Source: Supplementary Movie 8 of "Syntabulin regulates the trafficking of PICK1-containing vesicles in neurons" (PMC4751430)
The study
The authors work on PICK1, a peripheral membrane protein with a PDZ domain and a BAR domain that binds several synaptic receptors. They ask how PICK1-containing vesicles are transported in cells, and test whether syntabulin, a kinesin-binding protein, plays any part. They use COS7 cells and cultured rat hippocampal neurons.

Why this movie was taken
It shows GFP-PICK1 in an axon without any added syntabulin, for comparison with axons that also express syntabulin constructs. Primary rat hippocampal neurons were transfected with GFP-PICK1 on day 5 in vitro and imaged live on day 10 in saline containing TTX and picrotoxin, with a 60× objective. There is a single panel in greyscale; the bright signal is GFP-PICK1. The long process running across the field is an axon. One image was taken every 3 s for 5 min (101 frames). There is no printed clock or scale bar, and the direction of the cell body is not stated.

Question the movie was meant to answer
How do PICK1-containing structures in the axon behave over five minutes; do they change position, and if so, how far and in which direction?

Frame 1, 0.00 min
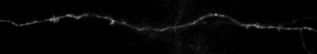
This axon carries GFP-PICK1, a peripheral membrane protein that dimerises through its BAR domain, which binds curved membrane, while its PDZ domains hold the tails of receptors such as AMPA-receptor subunits. PICK1 can therefore sit on vesicles as well as in the cytosol. Axonal microtubules generally point plus-end outward, so kinesins carry cargo away from the soma and dynein carries it back. Syntabulin is known to link kinesin-1 to some cargoes. None has been added here, so this axon shows how PICK1 structures behave with only whatever syntabulin the neuron makes itself. TTX blocks action potentials and picrotoxin blocks GABA-A receptors, so firing-driven changes should be minimal.

At the start, PICK1 fills the axon shaft continuously but unevenly. A few compact puncta and thicker patches stand out, notably at the crest of the axon's bend and where short protrusions leave the shaft. These may be vesicle clusters or presynaptic swellings, though a locally thicker axon would also look brighter. The close-up stretch holds mostly diffuse PICK1 with one elongated enrichment, near a faint crossing neurite. One frame cannot show motion. Fast motor transport, often around 1 µm/s, would shift a punctum by micrometres between 3 s images; anchored clusters would stay put. Without the soma's position, direction cannot be called anterograde or retrograde.

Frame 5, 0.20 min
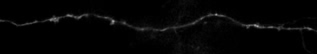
Over these first 12 s the axon keeps its brightest PICK1 structures in place: the punctum at the crest of the bend, the clusters at the short protrusions and the patches along the shaft all hold their positions in every frame. Cargo on a continuously running kinesin or dynein would have travelled roughly 10 µm in this time, so these structures are not on such runs. They may be tethered at presynaptic or other membrane-rich sites, or paused on microtubules, or may simply be thicker stretches of axon holding more PICK1.

The elongated enrichment below the crest lengthens, then looks like two neighbouring spots, but its main peak ends about where it began. Small carriers shuffling locally could do this, as could noise or slight focus changes, so I would not call it transport. Dim vesicles moving within the diffuse PICK1 could still escape detection at 3 s sampling.

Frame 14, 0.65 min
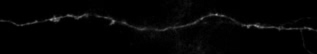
The axon still holds its main PICK1 structures in place after another 27 s, long enough for a cargo moving steadily at about 1 µm/s to travel nearly 30 µm. The punctum at the crest, the clusters at the short protrusions and the close pair beside the small protrusion past the bend all keep their positions. Such lasting immobility makes a very brief motor pause less likely, and favours tethered vesicle clusters, long-paused cargo or fixed swellings of the axon.

Between these stable sites, the weaker PICK1 signal is less settled. Next to the pair, a small spot shows briefly and later a broader patch becomes clearer, while the neighbouring elongated enrichment flattens and its peak wavers back and forth without net progress. PICK1 exchanging between membrane and cytosol, or small vesicles jostling locally, could do this, but the changes are close to frame-to-frame flicker. No punctum can be followed travelling along the shaft.

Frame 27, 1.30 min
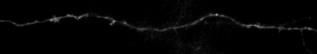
The axon again keeps its prominent PICK1 structures where they were, now for 78 s in all. The punctum at the crest, the clusters at the short protrusions and the patches past the bend show no net displacement. A hold this long fits anchored vesicle clusters or fixed swellings better than cargo between motor runs, although long-paused cargo remains possible. With no added syntabulin, nothing resolved here moves along the shaft in either direction.

The clearest change is at the protrusions. From about 0.75 min the main cluster shows two or three separate fingers beneath the shaft. The stub on the bright punctum nearer the low point draws out into a narrower rod, and a thin spike lengthens below the protrusion past the bend by 1.05 to 1.30 min. Actin-driven extension would do this while each base stays put, and PICK1 goes with the protrusion rather than along the axon.

The spot where the faint neurite meets the axon strengthens, fades and partly returns without leaving, which may be overlap of two processes or focus. The pair past the bend is dimmer only because the whole axon has lost about a tenth of its signal, as bleaching would cause, so it is not losing PICK1 locally.

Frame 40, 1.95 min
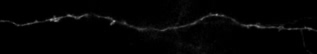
The axon still holds its main PICK1 structures in place, now for almost two minutes, but its main cluster of protrusions changes form. The separate fingers beneath the shaft draw together from about 1.35 min and by 1.95 min make one rounded lobe. This builds over many frames with the base fixed, so it is more than flicker; actin-driven folding of neighbouring protrusions is the probable cause, though tilting through focus could add to it. The punctum beside the lobe brightens around 1.60 to 1.75 min without shifting, which local gathering of PICK1 or focus could explain.

The punctum at the crest and the brightest patches past the bend have not shifted, and no punctum leaves them. With only the neuron's own syntabulin available, the resolved PICK1 pool continues to look anchored, or built into fixed swellings, rather than carried by motors.

The elongated enrichment at the low point of the axon tightens into a compact spot near 1.60 min, then spreads out again, its peak wavering without net progress. Vesicles jostling within a confined stretch could do this, but so could focus or noise. The spot where the faint neurite meets the axon also strengthens and weakens in place.

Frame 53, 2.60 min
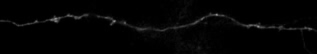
The axon reshapes one of its PICK1-rich sites without sending anything bright along the shaft. In the cluster around the short protrusions, the side lobe begins as a compact knot, spreads along the axon by about 2.30 min, gathers signal at its far corner around 2.40 to 2.50 min, then draws in to a narrower, more pointed shape by 2.60 min. The change builds over several frames and stays within the cluster, so it is probably a small actin-rich protrusion swinging or folding, taking its PICK1 with it. Vesicles shifting inside the lobe, or parts of it tilting through focus, could look similar.

The neighbouring punctum dims after about 2.05 min but stays put. No separate spot leaves it, so exchange with the cytosol or a focus change fits better than cargo departing.

One weak feature may move. Past the bend, between a thin side branch and the nearest fixed patch, a faint enrichment sharpens around 2.00 to 2.20 min and edges toward that patch by a little less than a punctum's width, while the patch and the branch do not shift with it. A small vesicle group creeping or a redistribution within the shaft could do this; it is close to the noise and far slower than a motor run. The punctum at the crest and the bright patches past the bend remain fixed at 2.60 min.

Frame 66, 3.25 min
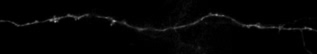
The axon keeps rearranging PICK1 inside its anchored sites and still shows no transport along the shaft. In the cluster around the short protrusions, the side lobe tightens by 2.70 to 2.80 min, spreads toward its far corner again at 2.90 min, then from 3.05 min draws its signal into a round spot that is sharp at 3.25 min, while the extension beside it thins and fades. Because the lobe has now gathered and spread more than once, a flexible, probably actin-based protrusion moving back and forth fits better than one-way cargo delivery. Vesicles collecting at one point inside it, or the lobe tilting through focus, remain possible.

The rod on the bright punctum nearer the low point changes too: from about 2.80 min its stalk thins and fades while the punctum at its base stays bright. A protrusion that narrows, or returns its PICK1 to the base, would look like this; so would the rod leaving the focal plane.

The thin spike on the protrusion past the bend is again clear in several frames, with a separate spot at its tip at 2.80 min, which fits a filopodium extending and withdrawing, or focus. The punctum at the crest stays fixed, so after more than three minutes PICK1 movement remains local, without a resolved run in either direction.

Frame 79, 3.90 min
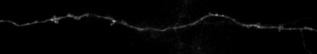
The axon still sends no resolved PICK1 structure along its shaft, now for almost four minutes. The punctum at the crest, the clusters at the short protrusions and the patches past the bend keep their places, which further supports tethered clusters or fixed swellings over brief motor pauses. Any mobile carriers too dim to stand out from the diffuse PICK1 would still be missed.

The protrusions again carry the visible change. The side lobe's round spot holds to about 3.50 min, then from 3.60 min stretches into an elongated lobe pointing away from the shaft, its base fixed. The punctum beside it brightens to a peak near 3.50 min and fades afterward in place. The rod nearer the low point keeps only a thin stalk with a knob of PICK1 at its tip, most distinct from 3.45 to 3.75 min. This fits flexible protrusions better than steady PICK1 accumulation, though focus could contribute; a knob on a thin stalk could be a small vesicle or a swollen tip.

At the low point, the elongated enrichment looks beaded at 3.70 min and smooth again by 3.80 min. A reversal this quick is no more than flicker, so it is not evidence of vesicles separating or fusing.

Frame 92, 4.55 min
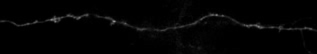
The axon's cluster of short protrusions folds into a loop, while its PICK1 stays within the same site. At 3.90 min the side lobe hangs off the shaft as two close spots. From about 4.10 min its far side reaches back toward the axon, and from 4.20 min a PICK1-containing bridge joins lobe and shaft around a dim gap, clear at 4.40 to 4.55 min. Because the bridge persists over several frames, it is more than flicker. A flexible, probably actin-based protrusion curling back onto the axon would explain it, as would a second protrusion growing out to meet the lobe. Overlap in projection could mimic contact, so I would not call it fusion.

The neighbouring punctum is still fairly bright at 3.90 min and then dims again in place. This reversibility further favours focus or local exchange over departing cargo. On the rod nearer the low point, the tip knob spreads back into a blunt wedge from about 3.95 min.

The crest punctum stays fixed, but from about 4.20 min a second, smaller spot sharpens on the shaft beside it, on the side toward the low point. PICK1 gathering locally would do this, and no spot is seen arriving from elsewhere. No PICK1 structure can be followed along the shaft.

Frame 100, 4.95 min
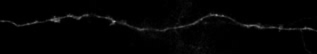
The axon fills in the loop at its cluster of short protrusions, and its PICK1 again stays within that site. The dim gap is still open at 4.60 min, fades from about 4.70 min and is replaced by a solid, broad lobe by 4.75 to 4.95 min. The lobe reaches as far from the shaft as before, so the protrusion has not withdrawn. PICK1 or membrane filling the space between its arms, the arms drawing together, or a tilt through focus that hides the gap would all look like this. Nothing leaves along the shaft.

The small spot beside the crest punctum remains distinct and edges very slightly away from it, by less than its own width, so this is local at most. Between the faint crossing neurite and the crest, the elongated enrichments waver and briefly look beaded. That is flicker rather than vesicle travel.

Over nearly five minutes, the main PICK1 structures therefore show local rearrangement but no directional run. This fits tethered clusters or swellings and little long-range transport with only the neuron's own syntabulin. One axon cannot show that syntabulin is limiting; that needs the comparison movies. Dim or fast carriers could still be missed.

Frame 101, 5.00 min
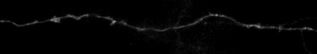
The axon ends the movie with its main PICK1 structures where they began: the punctum at the crest, the clusters at the short protrusions and the patches past the bend all hold through the last 3 s. At the low point, the separate beads seen at 4.95 min blend back into a nearly continuous stretch, and the spot at the crossing neurite merges with the shaft signal beside it. A single-frame change that restores the earlier smooth look is most simply noise or focus, not vesicles fusing or moving off.

Over five minutes, then, the bright PICK1 structures show no sustained displacement in either direction; the clearest changes are local reshaping at protrusions, probably actin-based, and the only hint of movement along the shaft was one faint enrichment edging by about a punctum's width. PICK1 here is probably held at tethered membranes or in fixed swellings, or is not coupled to active motors. Whether added syntabulin would mobilise it cannot be judged from this axon, and dim or fast carriers could still escape detection.

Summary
PICK1 dimerises through its BAR domain, which binds curved membrane, while its PDZ domains hold receptor tails, so axonal GFP-PICK1 can be both cytosolic and vesicle-bound. Long-range movement would require coupling to kinesin or dynein on microtubules. This axon, with only its own syntabulin, carries PICK1 diffusely along the shaft, with puncta and patches superimposed. From 0.00 to 5.00 min the main structures (crest punctum, protrusion clusters, patches past the bend) keep their places, and no bright punctum can be followed travelling. They are probably tethered vesicle clusters or fixed swellings; brightness alone cannot separate these.

The clearest changes are local. In the main protrusion cluster, separate fingers (about 0.75–1.30 min) draw together into a rounded lobe by 1.95 min, which spreads and tightens to about 3.50 min, bridges back to the shaft from about 4.20 min, and fills in as a solid lobe by 4.75–4.95 min, probably through actin remodelling. A rod-like protrusion nearer the low point thins from about 2.80 min and carries a knob at its tip at 3.45–3.75 min. Beading at the low point reverses within frames, so it is best read as noise or focus. The crest punctum ends dimmer, but the whole axon loses a similar share of its signal, so bleaching is enough to explain it.

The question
The bright PICK1 structures in this axon show no sustained displacement in either direction over five minutes. The 0.00, 1.30, 2.60, 4.55 and 5.00 min frames show the same main sites in the same places; what changes is the shape and brightness within them. The only hint of movement along the shaft is a faint enrichment past the bend that edges about one punctum's width toward its neighbour between about 1.70 and 2.70 min, barely above noise. In the study's comparison axons with full-length or N-terminal syntabulin, by contrast, some puncta clearly travel in runs separated by pauses while others stay put, so movement of that kind would have been seen here. The movie answers clearly for bright structures, but only partly for PICK1 as a whole: a steadily moving spot about a sixth as bright as the crest punctum should have shown up, whereas dimmer or very fast carriers could be missed. Without a scale bar, the limit on movement cannot be given in micrometres, and with the soma unmarked, any small shift could not be called anterograde or retrograde. One axon per condition cannot establish that syntabulin makes the difference, and the axons also differ in how punctate their PICK1 is.

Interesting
First, PICK1-containing protrusions reshape while their bases stay fixed (0.75–4.95 min). PICK1 has been reported to bind actin and inhibit Arp2/3 [PMC4228833; PMC3725416], but other work found that it neither binds nor inhibits Arp2/3 [PMC8810855], so it might influence this remodelling or simply fill the protrusions. I am fairly sure of the reshaping, unsure of PICK1's role. Co-imaging LifeAct and a membrane marker, then comparing PICK1 knockdown or a mutant reported to lose Arp2/3 binding, would test it.

Second, the crest punctum has a fainter patch on the side away from the low point from the start, and on its other side a smaller spot sharpens only from about 4.20 min. It could be local vesicle rearrangement or a small protrusion; confidence in its cause is low. Faster imaging with photoactivatable PICK1 would show whether material passes between the spots.

Third, the stable sites may be presynaptic boutons retaining PICK1. Their persistence is clear, their identity a guess. Synaptophysin or bassoon labelling would identify them, a cytosolic volume marker would reveal swellings, and FRAP would separate bound from exchanging PICK1.

